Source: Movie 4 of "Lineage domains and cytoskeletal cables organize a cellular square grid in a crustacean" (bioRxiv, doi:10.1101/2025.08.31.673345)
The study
The authors follow cell lineage, cell shape and tissue mechanics in the surface epithelium of the early embryo, using long-term multiview lightsheet imaging, fixed stainings, laser cuts and a drug.

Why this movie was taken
It follows a chosen group of ectoderm cells near the ventral midline in one unperturbed living embryo (Embryo 1). The embryo was injected with Lyn-EGFP mRNA (plasma membrane) and H2A-mCherry mRNA (nuclei). The view appears to show only the membrane signal, in inverted grey (membranes dark). The curved surface was computationally flattened to 2D, and frames were aligned by hand, so drift of the whole field is not reliable. Yellow outlines are tracked membranes (TissueAnalyzer) of cells selected at about 66±2 h post fertilization and traced backwards. Single panel; no clock or scale bar visible. The lightsheet recording was taken every 10 min; this movie's interval is not stated separately. Anterior is probably up (as in the paper's figures, not stated for the movie).

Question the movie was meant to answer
How do the shapes, number and relative positions of the outlined cells change over time, if at all?

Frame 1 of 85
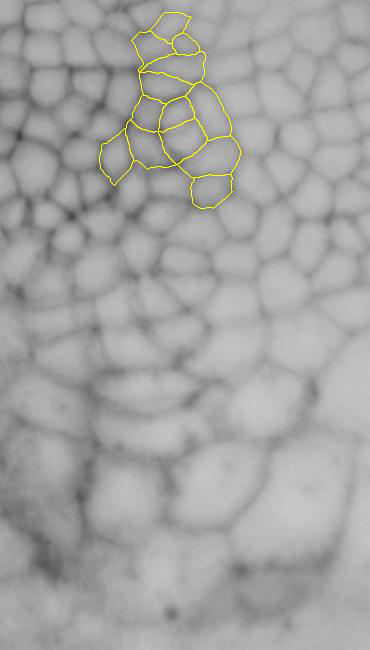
The system is the ventral surface ectoderm of an early Parhyale embryo, a single-layered epithelium building the germband. From other work, scattered ectoderm cells condense into this sheet and then sort, progressively from anterior to posterior, into a grid of transverse rows. These rows divide in an oriented way to make parasegments, and a specialised column of cells forms the ventral midline. Cells can reshape such a sheet by dividing, changing shape or exchanging neighbours, driven by their own junctional and cortical tension or by pull from surrounding tissue.

Lyn-EGFP marks the plasma membranes, so cell outlines and contacts can be followed. The outlined cells were chosen at about 66 h and traced backwards, so the roughly 13 seen here are those cells or their ancestors, and the movie tests how they reach their later arrangement.

At present they form an irregular patch: nearly single file anteriorly, two to three cells abreast further back, with one cell out to the side. Their shapes vary from small and rounded to transversely wide, and no clean midline column is evident. The surrounding cells are compact polygons without a clear grid, while those far posterior are much larger, probably less condensed or extraembryonic, although flattening may exaggerate their size.

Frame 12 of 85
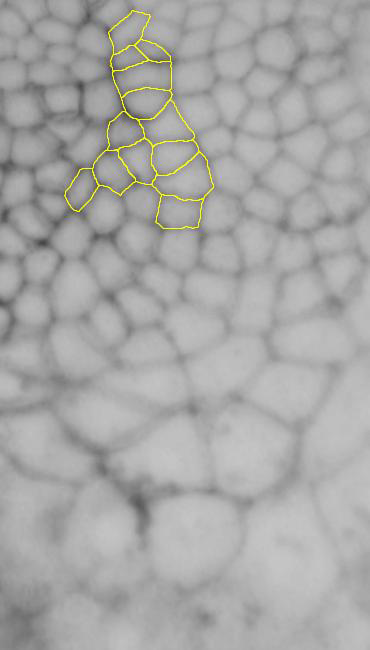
The outlined epithelium is already remodelling, and it does so by cells trading neighbours and changing shape rather than by dividing: I count 13 outlined cells at both ends of the interval. The main change is in the broad middle of the patch. One central cell, which had been wedged between left and right neighbours, appears to slip posteriorly. Those neighbours now touch in front of it, while it lies between two cells that had been closer together. Cell identities there depend on the tracking.

Meanwhile the small rounded anterior cell flattens into a wedge, and the most posterior cell becomes more rectangular. Such exchanges probably require some junctions to shrink and others to grow, but the membrane label cannot tell local contractility from pull by surrounding tissue.

Far behind, two large cells start stacked front to back, stretched from side to side and thin along the body axis, perhaps sisters, though no division was seen. The rear one deepens into a triangle. The outlined patch is still not a single-file column.

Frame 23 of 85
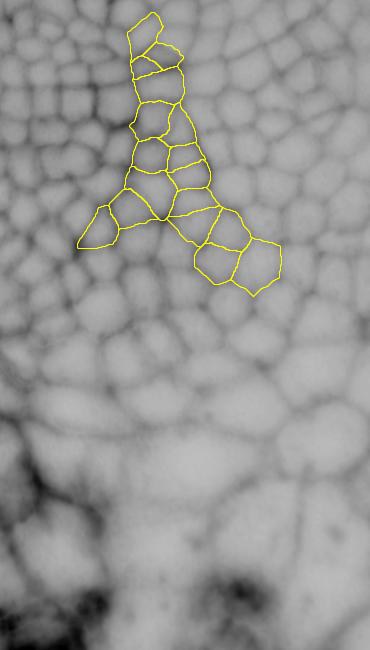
The outlined epithelium now adds cells by division as well as rearranging: the outlined count rises from 13 to 17, so division joins the neighbour exchange seen earlier. Three cells of the longer arm and its flank divide one after another, not in a synchronous wave. A cell near the posterior end of the arm splits first, then one in the middle of that flank, then the elongated cell at the front of the flank. The fourth addition, beside the hindmost cell, is probably not a daughter: it covers tissue where an unoutlined neighbour already lay, and the hindmost cell keeps its size. Without the nuclear signal, mitosis is inferred from new boundaries and the tracking.

The division orientations are mixed. The arm cell leaves side-by-side daughters, while both flank cells leave daughters stacked front to back, probably lengthening that flank. The five most anterior cells and the other flank do not divide, but the flank cells still shift, and the centre settles into two columns abreast. The arms splay posteriorly around non-outlined cells.

Beside the anterior patch, squarish neighbours now align in short rows, probably early grid formation. The future midline cells are not yet a single file.

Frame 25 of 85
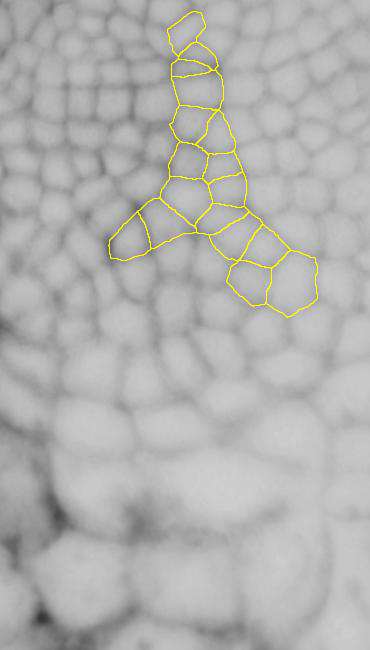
The outlined epithelium returns to remodelling without division: the count stays at 17, and the anterior end takes a step toward single file by cell intercalation. The second and third cells had lain partly side by side, both touching the foremost cell. Over this interval the second cell wedges between the other two, so the contact between the foremost and third cells shrinks steadily to almost a point, and the third cell flattens transversely. Such an exchange narrows and lengthens the column without adding cells. Either shortening of that junction or pull from neighbouring tissue could drive it, and the membrane label cannot separate the two.

Just behind the wide fourth cell, the left partner of a pair broadens across the file while the right partner becomes a triangle tapering forward. This is probably early staggering, but they remain abreast. The posterior arms stay splayed, and the fork between them opens slightly, exposing the central cell to non-outlined neighbours.

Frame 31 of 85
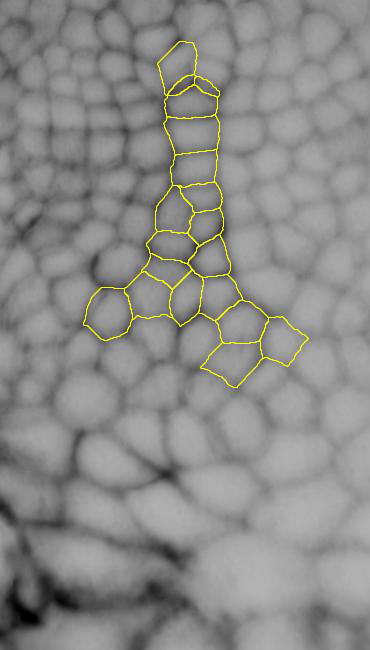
The future midline is lengthening its single-file stretch by intercalation, with two more cells added by division (17 to 19). The fifth and sixth cells, previously abreast, sort into sequence: the left one spreads across the whole file within a few frames, and its partner loses its forward tip and drops behind it. This bears out the staggering suspected earlier. Three full-width cells now stack like ladder rungs, while those behind remain paired, consistent with ordering spreading from front to back.

One division splits the left central cell into front and back daughters early on. At the front, the second cell swells to about twice its area and then divides into left and right daughters, as expected for premitotic rounding. Its swelling ends a brief return of contact between the first and third cells, so the exchange I described there flickers and then holds. Over the next two frames the two daughters shrink to thin wedges between the foremost cell and the third, both of which enlarge.

The posterior arms stay splayed. Junction contraction, tissue pull, or both could drive this sorting; membrane outlines alone cannot tell.

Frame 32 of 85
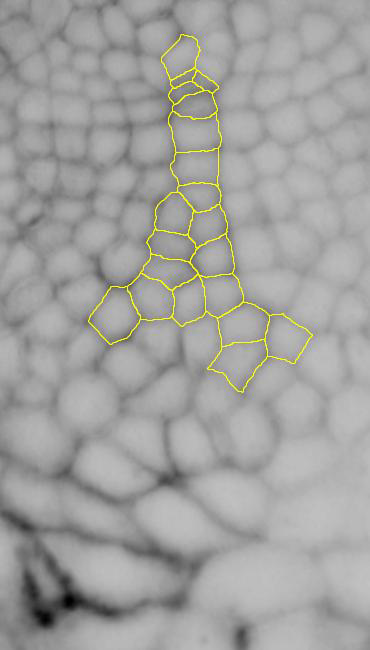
The future midline adds another cell at its front while ordering continues behind (19 to 20 outlined cells). The third cell, a full-width block one frame ago, now has a slanting wall that leaves one daughter forward and to the left and the other, larger one behind and to the right. It had enlarged beforehand, and it divides only three frames after the second cell, so the anterior cells are probably going through a shared round of division. It also shows that a cell already spanning the file can still divide. Front-to-back daughters could lengthen the file, though here the slant temporarily makes its front less regular.

Farther back, neighbour exchange advances without division. The small cell behind the fifth-cell rung broadens to line almost its whole rear wall, and its left neighbour loses most or all of its contact with that rung. At the fork, the left central cell widens across while the contact between the cell behind it and the right flank shrinks to a point. Both changes span one frame, so they may still reverse, as an earlier exchange did.

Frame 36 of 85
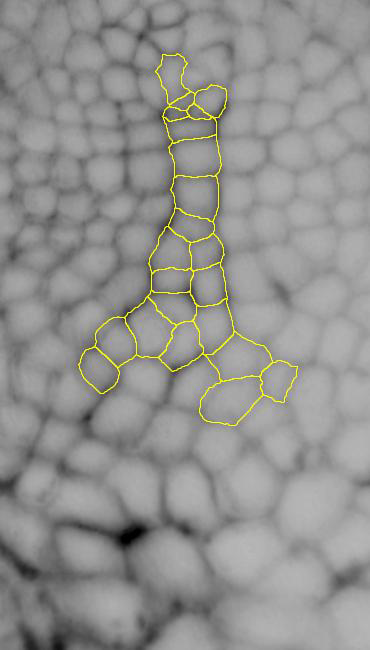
The future midline completes both exchanges that were tentative in the last note, so they did not revert. The small cell behind the fifth-cell rung now spans the file, its former left neighbour sits fully behind it, and four full-width cells stack in sequence. At the fork, the lower left central cell builds a new contact with the rear right-flank cell, while the hindmost central cell stays behind that junction. New left-right contacts bring the flanks together, as expected if ordering spreads backward by intercalation.

Two outlined cells are added by the last frame (20 to 22), but only one is clearly a division: the outer cell of the left arm looks rounder before splitting obliquely along the arm. At the front, a rounded cell bulging beyond the file becomes outlined. It is far larger than the thin right-hand cell beside it, and it lies where a separate, unoutlined cell already sat, so it is probably a neighbour joining the traced group rather than a daughter. The first full-width rung shortens slightly front to back, perhaps compressed by the small cells ahead, but outlines do not measure force.

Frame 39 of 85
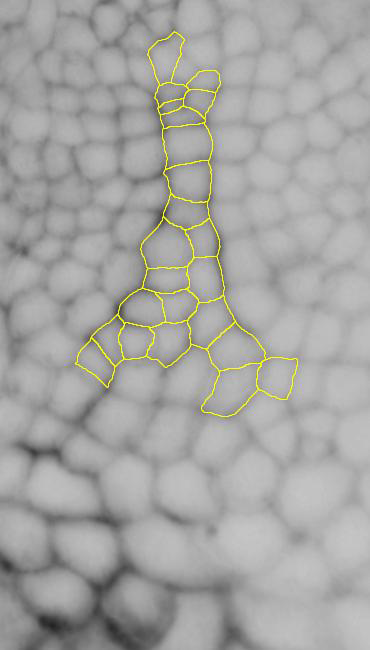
The future midline gains one cell by division (22 to 23) at the fork, while neighbour exchange continues ahead of it. The large left central cell first rounds up, then by the last frame has split into front and back daughters. Rounding before the split fits mitosis, though no nuclei are shown. The front daughter now touches the cell ahead on the left flank, cutting the small central cell off from the patch edge. The fork is locally more crowded, and a two-by-two block of cells has formed there.

Just behind the four rungs, the left cell bulges across and gains a short contact with the rear cell of the right flank. Their near four-way junction becomes staggered, possibly an early step toward the sequential order seen further forward.

At the front, two small recent daughters expand, as cells often do after division, and the right-hand pair settles front to back. The first rung stays thin beneath them, so crowding there is not yet resolved.

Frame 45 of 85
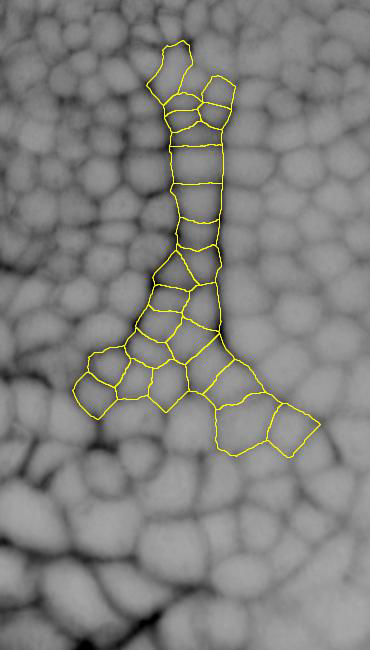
The future midline keeps converting cells abreast into a sequence, adding just one by division (23 to 24). The large left cell behind the four rungs divides first, into front and rear daughters. Its bulge across the file, which I read as a step toward sequential order, was therefore probably pre-mitotic swelling. The right partner then takes over almost the whole rear wall of the fourth rung, while the front daughter narrows to a triangle touching it only at its tip, so a fifth rung may be emerging.

At the fork, the small central cell wedges steadily between two right-flank cells until they lose contact and it reaches or nearly reaches the patch edge. Three cells abreast thus resolve into two staggered columns, narrowing the patch. Junction shrinkage or tissue pull could drive this.

The thin cells beneath the front pair regain some depth, but the front stays forked. Behind the patch, an unoutlined cell rounds up and is replaced by two small round cells, so division continues in the surrounding ectoderm.

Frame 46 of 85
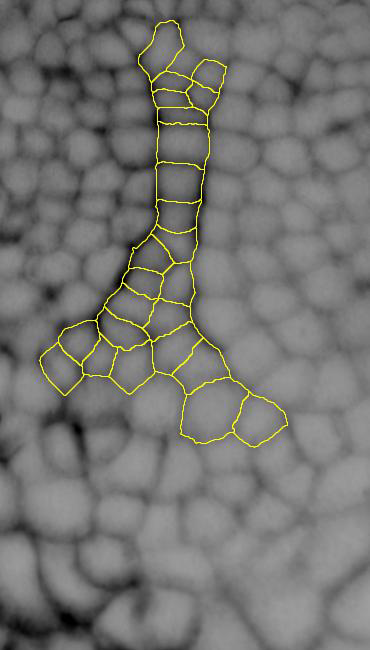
The future midline completes a fifth full-width cell by neighbour exchange alone; the count stays at 24. The right-hand cell behind the four rungs now reaches the opposite edge of the file. The triangular cell that had touched the fourth rung at its tip is cut off from it and lies behind. This supports the emerging rung I suspected and continues the front-to-back spread of ordering.

Further back, the small central cell now has a clear stretch of outer edge on the right flank, so its wedging was not a passing contact. Its contact with the hindmost central cell shrinks to about a point, bringing left and right cells almost together across it. That exchange may still reverse.

In the surrounding ectoderm, the two small round cells behind the patch now share a broad wall, as fits new sisters spreading after division. Behind them, one large cell appears to be replaced by two side by side, probably another division. The arms shift relative to the file, but hand alignment makes that hard to interpret.

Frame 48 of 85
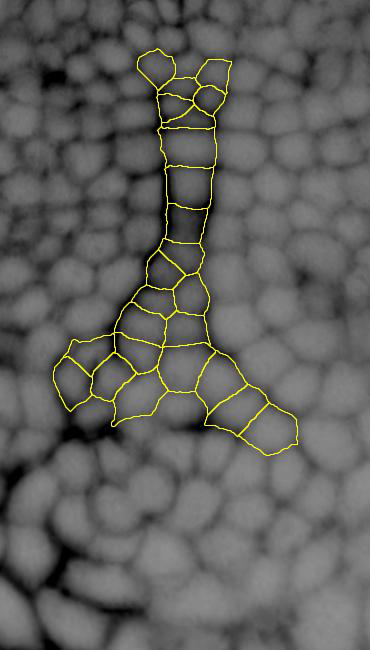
The future midline completes the exchange at the fork that was left tentative, and does so by neighbour exchange alone; the count stays at 24. The left and right cells that had nearly met now share a clear wall by the next frame and keep it, separating the small central cell from the hindmost one. The cells ahead of the fork consequently settle into left-right pairs, probably an intermediate step before they sort into single file. Just behind the fifth rung, the left cell extends inward and that rung's contact with the right-hand cell narrows, a possible start to the next sequential step.

At the front, the thin cell becomes triangular and wedges forward between the two cells ahead, whose mutual contact shrinks almost to a point. This relieves its flattening, though the front remains forked.

Behind the patch, a large rounded unoutlined cell becomes two-lobed with an indented waist, as expected during cytokinesis. The right arm's largest cell seems to shrink abruptly, but changed surface flattening could contribute.

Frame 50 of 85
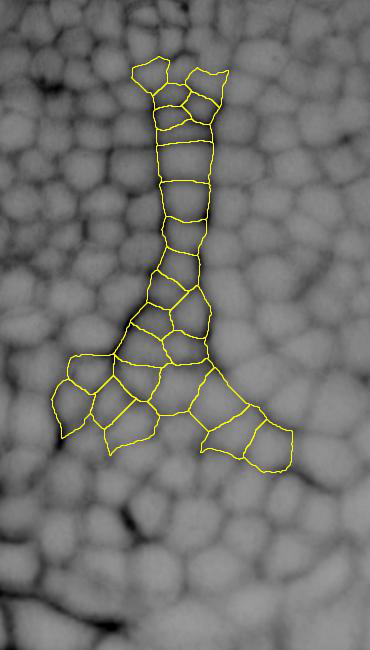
The future midline adjusts its ordering without adding cells: the count stays at 24. At the front, the exchange I described as nearly complete reverses. The left and right cells regain a clear mutual wall, and the thin cell beneath them withdraws its forward tip. That thin cell keeps its full width but deepens at its ends, so it recovers as a rung by evening out its shape, while the small right-hand cell beside it expands.

Behind the fifth rung, the left triangular cell extends further inward, and the right cell stretches front to back and keeps only a short contact with that rung. This continues the staggering toward a sixth step, but the exchange is unfinished. The pairs further back keep the same neighbours.

Behind the patch, the two-lobed cell separates into two daughters. A dense membrane signal, or possibly a narrow cleft, marks their interface, and they become more polygonal as the crescent-shaped cells around them relax, as expected when mitotic rounding ends.

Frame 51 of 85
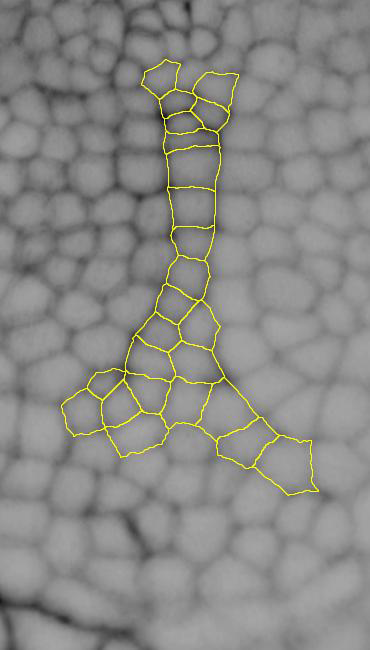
The future midline tightens its rear order by neighbour exchange alone; the count stays at 24. Behind the fifth rung, the right-hand cell's remaining contact with that rung shrinks almost to a point, so the left cell now lines nearly the whole rear wall. A sixth sequential step is therefore close, though contacts this small have reversed before.

At the fork, the first cell of the right arm gains a short contact with the right-hand paired cell ahead. This seals the cell between them off from the patch's outer edge and draws the base of the arm against the stem. On the left arm, the outermost cell broadens along its inner neighbour, closing the notch beside the hindmost cell, while the cell in front of it shrinks.

Junction contraction or tissue pull could drive these exchanges. The last right-arm cell enlarges just as abruptly as the arm's large cell shrank earlier, so area changes in the arms may partly reflect flattening or tracing.

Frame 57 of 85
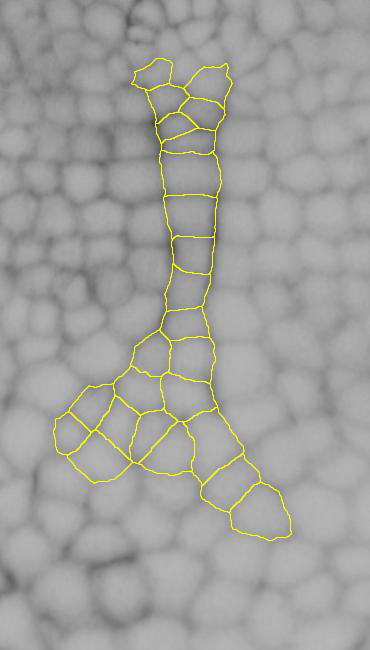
The future midline completes its sixth sequential step and begins a seventh by neighbour exchange alone; the count stays at 24. The left cell behind the fifth rung first severs its right partner's last contact with that rung, then broadens across the file. That right cell now lines nearly all of the new rung's rear wall, leaving the left cell behind only a short contact. The last few steps have thus come from right, left and now probably right, as if two columns were zipping into one.

The fork also converges. Late in the interval, the hindmost central cell tapers forward and nearly loses the paired cell ahead, while the first right-arm cell spreads beneath that pair toward its left counterpart. This exchange is unfinished.

Beside the rungs, non-outlined cells form clearer transverse rows, suggesting the midline and grid are ordering together. Local junction contraction and pull from this tissue both remain possible. The front stays forked.

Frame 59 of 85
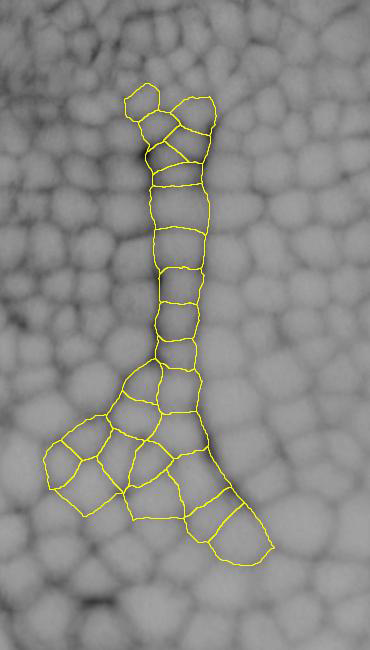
The future midline advances at its fork by neighbour exchange alone; the count stays at 24. The exchange left unfinished there has now gone through: the hindmost central cell draws its forward tip back and loses the right-hand paired cell ahead, and the first right-arm cell gains a short contact with the small central cell. That paired cell, the second on the right behind the rungs, also wedges leftward. Its left partner's wall with the small central cell shortens in the first frame and is nearly a point in the second. It therefore begins to extend across the file, probably preparing another sequential step.

Just behind the sixth rung, the left cell keeps only a tiny contact with it, so a seventh rung is close but unfinished. The right-hand cell also gains a short contact with the next left cell, a tentative change. The established rungs keep their order, showing that file to be stable while remodelling concentrates behind it. The front stays forked.

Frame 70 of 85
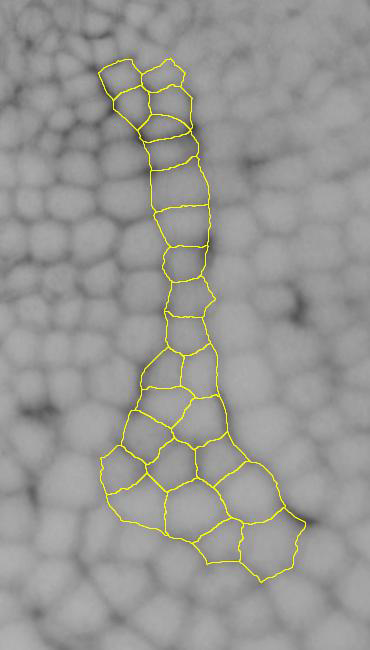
The future midline converges at both ends by neighbour exchange alone; the count stays at 24. At the front, the small triangular cell quickly spreads across to become a full-width rung, pinching the right-hand cell off the thin rung behind it. The file now has seven full-width cells, and this newest one joined ahead of the others, so ordering spreads forward as well as backward. The two foremost cells meet later, closing the long-lived fork into two pairs.

The rear arms draw in. The first left-arm cell steps toward the stem, separating the second left cell from the left central cell and touching the second right cell. The small central cell wedges out to the right edge, undoing the seal I described earlier. The left arm and hindmost central cell steadily build a long shared wall, closing the notch once filled by non-outlined cells.

The next rear step I called close has receded: the left cell there, after shrinking its contact with the last rung almost to a point, widens it again, while the next left cell extends behind it. Ordering thus advances with reversals. Active junction shrinkage or pull from the neighbouring grid could draw the arms inward.

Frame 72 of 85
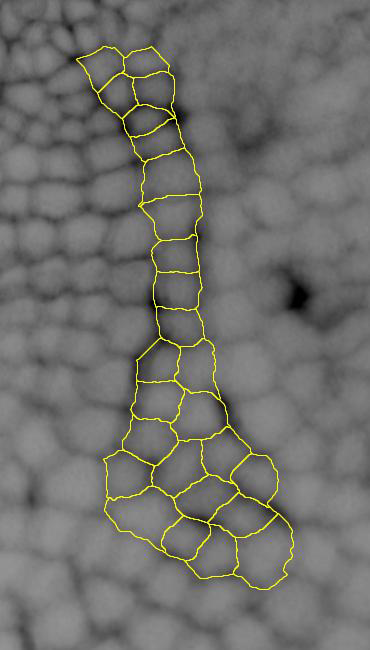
The future midline resumes dividing at its rear, the first additions since its earlier burst (24 to 26 outlined cells), while the ordered file keeps its sequence. The hindmost central cell divides first, with a nearly transverse wall separating front and back daughters. One frame later the large right-arm cell beside it divides obliquely, leaving a front-outer and a rear-inner daughter. Both mothers were among the largest outlined cells, and each new wall cuts them into markedly smaller cells, as expected for division with little growth.

By the tracking, these two mothers are sisters, born in the first division seen in the movie, 55 frames earlier. They therefore probably start a second round in this group, and their near-synchrony fits a shared cell-cycle length. The front-back division supplies cells along the future file's axis, but for now the rear is more crowded, not narrower.

Ordering ahead stalls: the pair behind the last rung stays side by side, and the second left cell becomes squarer instead of extending behind that pair. The first left-arm cell keeps and strengthens its contact with the second right cell.

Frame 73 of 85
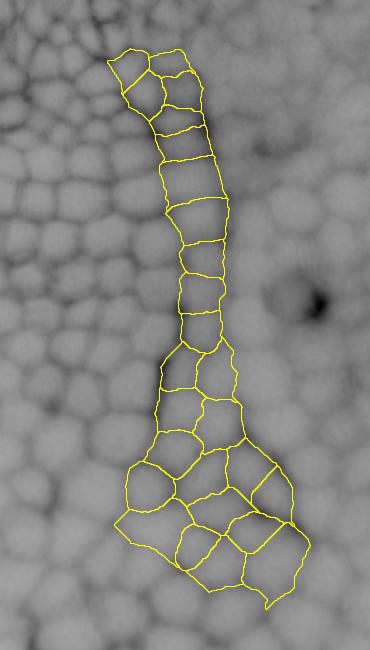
The future midline pauses between steps over this single frame: the count stays at 26, the file keeps its order, and no exchange clearly completes. The two recent divisions hold, with each pair of daughters still sharing a wall, so the rear stays crowded.

Smaller adjustments show where it may remodel next. The last rung bulges backward between the two cells behind it, and their junction shifts slightly rightward along its rear wall. The two cells now share that wall about equally, so the pair leans only weakly toward a sequential step that has reversed before.

Near the front, the former triangular cell gains a short right edge where it had tapered almost to a point, securing its width as a rung.

On the left arm, the foremost cell rounds from a boxy outline. This could be premitotic rounding, as in earlier divisions, or simple relaxation; only a new wall would distinguish them.

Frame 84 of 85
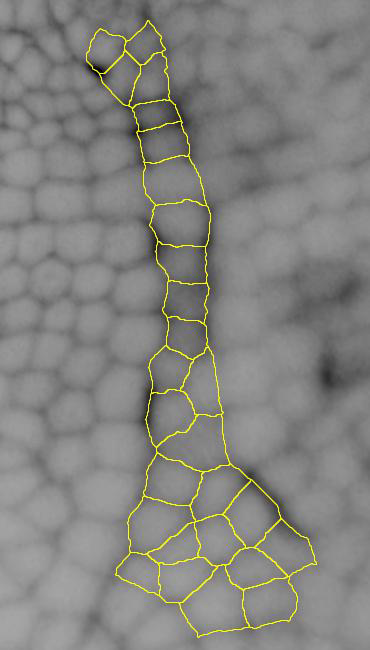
The future midline keeps staggering into sequence behind a stable file of seven full-width cells, and late in the interval one more division brings the count from 26 to 27. The second right-hand cell behind the file moves beneath its left partner. By the end it spans the patch, and the partner's wall with the cell behind has shrunk to about a point. The four cells there now zigzag, a likely step before single file. The pair ahead stays unresolved: the right cell nearly loses the last rung, then regains a short contact. At the front, the second right cell spreads over almost the whole front of the first rung.

The large outer left-arm cell divides obliquely between the last frames, leaving inner-front and outer-rear daughters. The left-arm cell that had rounded does not divide, so simple relaxation is now likelier than premitotic rounding.

Ordering thus remains incomplete posteriorly. Local contraction and pull from the neighbouring rows both remain possible.

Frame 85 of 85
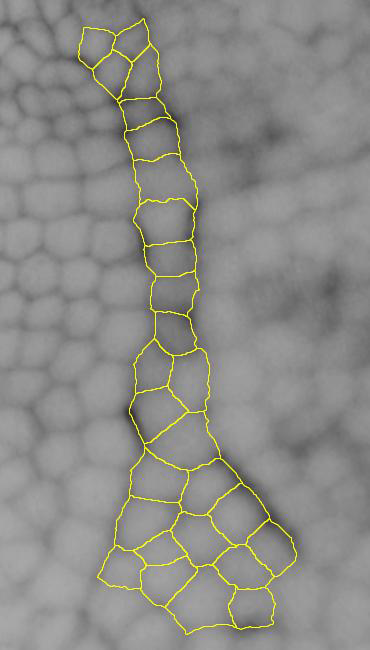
The future midline ends the movie still sorting behind a stable file of seven full-width cells, by shape change and neighbour exchange alone; the count stays at 27. Behind the file, the left cell gives up a little of the last rung's rear wall and its right partner keeps its share, so that pair stays abreast. The next left cell stays wedged between this right cell and the wide one behind it, so the zigzag holds and no step completes.

In the rear cluster, a left flank cell gains a short wall with a central cell, separating the small inner daughter from the central cell ahead. This brings the left flank inward but is only one frame old.

Across the movie, about a dozen divisions and two neighbours that became outlined roughly doubled the 13 traced cells, while intercalation built most of the file. Ordering spread mainly backward, with reversals, and added one cell at the front, leaving two pairs ahead of the file and an unsorted rear. Local contraction versus tissue pull remains unresolved by outlines alone.

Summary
The ventral ectoderm builds its presumptive midline by combining cell division with neighbour exchange. Division supplies cells and exchange puts them in sequence. If frames are 10 min apart (not stated for this movie), it spans about 14 h, probably ending near 66 h.

Over frames 1–23 the irregular patch of 13 traced cells remodels and grows to 17, but stays mostly two or three cells abreast. Over frames 25–46 side-by-side cells sort into a file of five full-width cells, while staggered divisions bring the count to 24. Over frames 48–70 no outlined cell divides, yet two more cells join the file, one behind it and one in front, and the fork behind it draws together. After three late divisions (frames 71–83), the movie ends with 27 cells: seven full-width cells, two pairs in front and an unsorted rear. The late divisions are probably a second round, since all three mothers were born in divisions at frames 16–19.

Ordering spreads mainly backward, and also forward by one cell, with reversals, as neighbouring cells form transverse rows. Junction contraction within the file and pull from neighbouring tissue could each contribute.

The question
The outlined cells rise from 13 to 27, by about twelve divisions plus two existing neighbours that become outlined (frames 22 and 36). They change from an irregular patch into a long column: in the flattened view it becomes about three times as long while its typical width hardly changes. Frames 1, 32, 48, 59 and 85 show this. Cells abreast slip between each other, span the file and become roughly rectangular, while the rear stays broad. Exchange can order cells without division: the count holds at 24 over frames 48–70 while the file grows from five to seven. Apparent cell area also rises by about 60% over the movie, so the lengthening is not due to exchange and division alone, although flattening may add to it.

The movie answers the descriptive question clearly for this group, but only partly for midline formation as a whole. It shows one embryo, sorting is unfinished, and flattening limits area measurements. Backward tracing from a chosen group also favours apparent convergence. The movie does not identify the driving force.

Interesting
1. Cells in the file may divide less. The two cells that form its early core never divide in 85 frames. One full-width cell does divide at frame 32, but none after that, while three rear cells divide a second time 55–64 frames after birth. Entering the file may accompany a cell-cycle pause or midline fate. Confidence is low to moderate, because several rear cells of similar age also had not divided again by the end; nuclear tracking, S-phase labelling and midline markers over a longer recording would test it.

2. Exchanges are reversible until a cell spans the file. Small contacts form and retract (frames 25–28, 48–50, 66–70), whereas the file's order persists. Full-width contact may stabilise position through adhesion or tension. Confidence is moderate for the pattern and low for the cause; contact lifetimes across embryos, myosin imaging and junction cuts would test it.

3. The file's flanks become darker than typical nearby boundaries. They are not clearly so at frames 20 and 32, but from frame 45 onward they usually are, most strongly around frame 48. This could reflect membrane enrichment, a shallow groove or a specialised tissue boundary, although projection and uneven illumination could also produce it. Confidence is moderate for the pattern and low for the cause; unflattened cross-sections, actin and phospho-myosin staining, and cuts along versus across the flank would separate these.

